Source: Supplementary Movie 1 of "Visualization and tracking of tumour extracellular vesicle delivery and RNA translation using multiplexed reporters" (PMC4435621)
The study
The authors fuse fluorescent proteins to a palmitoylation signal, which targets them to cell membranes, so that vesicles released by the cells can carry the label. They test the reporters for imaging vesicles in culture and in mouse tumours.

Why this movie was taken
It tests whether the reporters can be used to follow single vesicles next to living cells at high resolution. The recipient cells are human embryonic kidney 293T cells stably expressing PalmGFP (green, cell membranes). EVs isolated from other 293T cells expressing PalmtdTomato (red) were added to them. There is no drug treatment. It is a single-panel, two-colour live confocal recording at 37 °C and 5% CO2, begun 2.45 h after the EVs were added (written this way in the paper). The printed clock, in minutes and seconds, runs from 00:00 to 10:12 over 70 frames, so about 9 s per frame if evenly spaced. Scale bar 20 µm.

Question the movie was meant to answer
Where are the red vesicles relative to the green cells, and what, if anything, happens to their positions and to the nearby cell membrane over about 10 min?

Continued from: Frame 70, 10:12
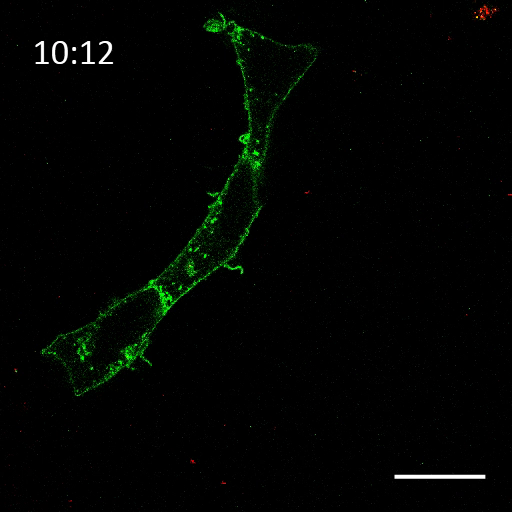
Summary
The 293T cells keep earlier-acquired EV cargo inside while their surface continually folds and unfolds. PalmGFP anchors to the plasma membrane and probably also marks endosomal and Golgi membranes; PalmtdTomato marks donor-derived EV material. At 0000 PalmtdTomato already lies within the middle and lower cells' outlines. Endocytosis during the preceding 2.45 h would explain this, but uptake was not seen. The middle cell's spot stays with one PalmGFP structure, which looks like a ring about 3 µm wide at 07:57–08:06, and is still faintly visible at 10:12. It moves over only about 4 µm and fades and returns, as cargo in a slow endosome moving through the optical section would.

Ruffles and fingers, probably actin-driven, change within seconds to tens of seconds. Some close into loops, then open or recoil (01:30, 03:27, 04:12, 06:18). EVs outside mostly relocate between frames, and contacts at 00:09, 02:06 and 04:57 vanish by the next frame.

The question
The movie answers partly. EV material occupies three places: inside cell outlines beside or within PalmGFP structures (0000, 05:24, 07:57–08:06, 10:03), briefly at cell edges (02:06, 04:57), and free or loosely held outside. Internal material stays local, whereas outside material mostly moves. The longest-lasting EV signal near a cell's edge is at the lower cell's flank: a spot at the base of a ruffle holds within about 1 µm from 04:21 to 04:48, on the inner side of the outline. It is probably endosomal, but its arrival was not seen. The membrane remodels throughout, including where no EV is visible, so EVs need not cause it. I saw no entry, fusion or proven capture from outside.

The middle cell's cargo falls to about 30% of its starting signal, but the stuck outside aggregate falls to about 23%, while passing EVs dim much less and PalmGFP stays equally sharp. Bleaching of material that stays in the beam therefore explains the overall loss better than degradation; the brief dips more likely come from cargo moving in depth. One section, gaps of about 9 s and spots that may be clusters leave single-vesicle uptake and enclosure unresolved.

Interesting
Ring-shaped ruffles often fail to internalise. The upper cell's ring looks closed from 05:42 to about 06:09, has a gap by 06:18, and is a smaller curl, still outside, at 07:12. Macropinocytosis may therefore be inefficient here. In macrophages, blocking PI3-kinase leaves ruffles that appear to close but then retract to the surface (PMC8355319), so weak PI3-kinase signalling is one possible reason. I am fairly sure of the opening, less of full closure; fast z-stacks with fluid dextran, an actin reporter and a PI3-kinase product reporter would test it.

The lower cell's lower corner draws in about 8 µm between 0000 and 10:12, fastest (nearly 2 µm/min) from about 04:48 to 06:36, while the outside aggregate and the upper cell's far corner hardly move. Stage drift is therefore unlikely. From about 07:57 its other end bows into the middle cell and stays bowed, perhaps pushed by the same retraction. It could be losing adhesion or contracting. I am confident of the retraction, not its cause; paxillin imaging, myosin inhibition and a no-laser control would help.

The round PalmGFP body travels about 31 µm in nearly one direction from 01:57 to 06:09, about 0.12 µm/s, too directed for free diffusion. Medium flow seems likelier, and could also carry EVs past cells. By contrast, an EV beside the upper cell, fading and returning, stays near one site until about 07:12 and then creeps several micrometres closer before vanishing at about 09:27. If it is one EV, an unseen thread may hold it, but whether a cell pulls it is a guess. Tracer beads would test flow, and z-stacks with brighter membrane imaging would test for threads. The body may be a large vesicle or bleb shed by a PalmGFP cell, but its origin was not seen; annexin V and longer imaging would test that.

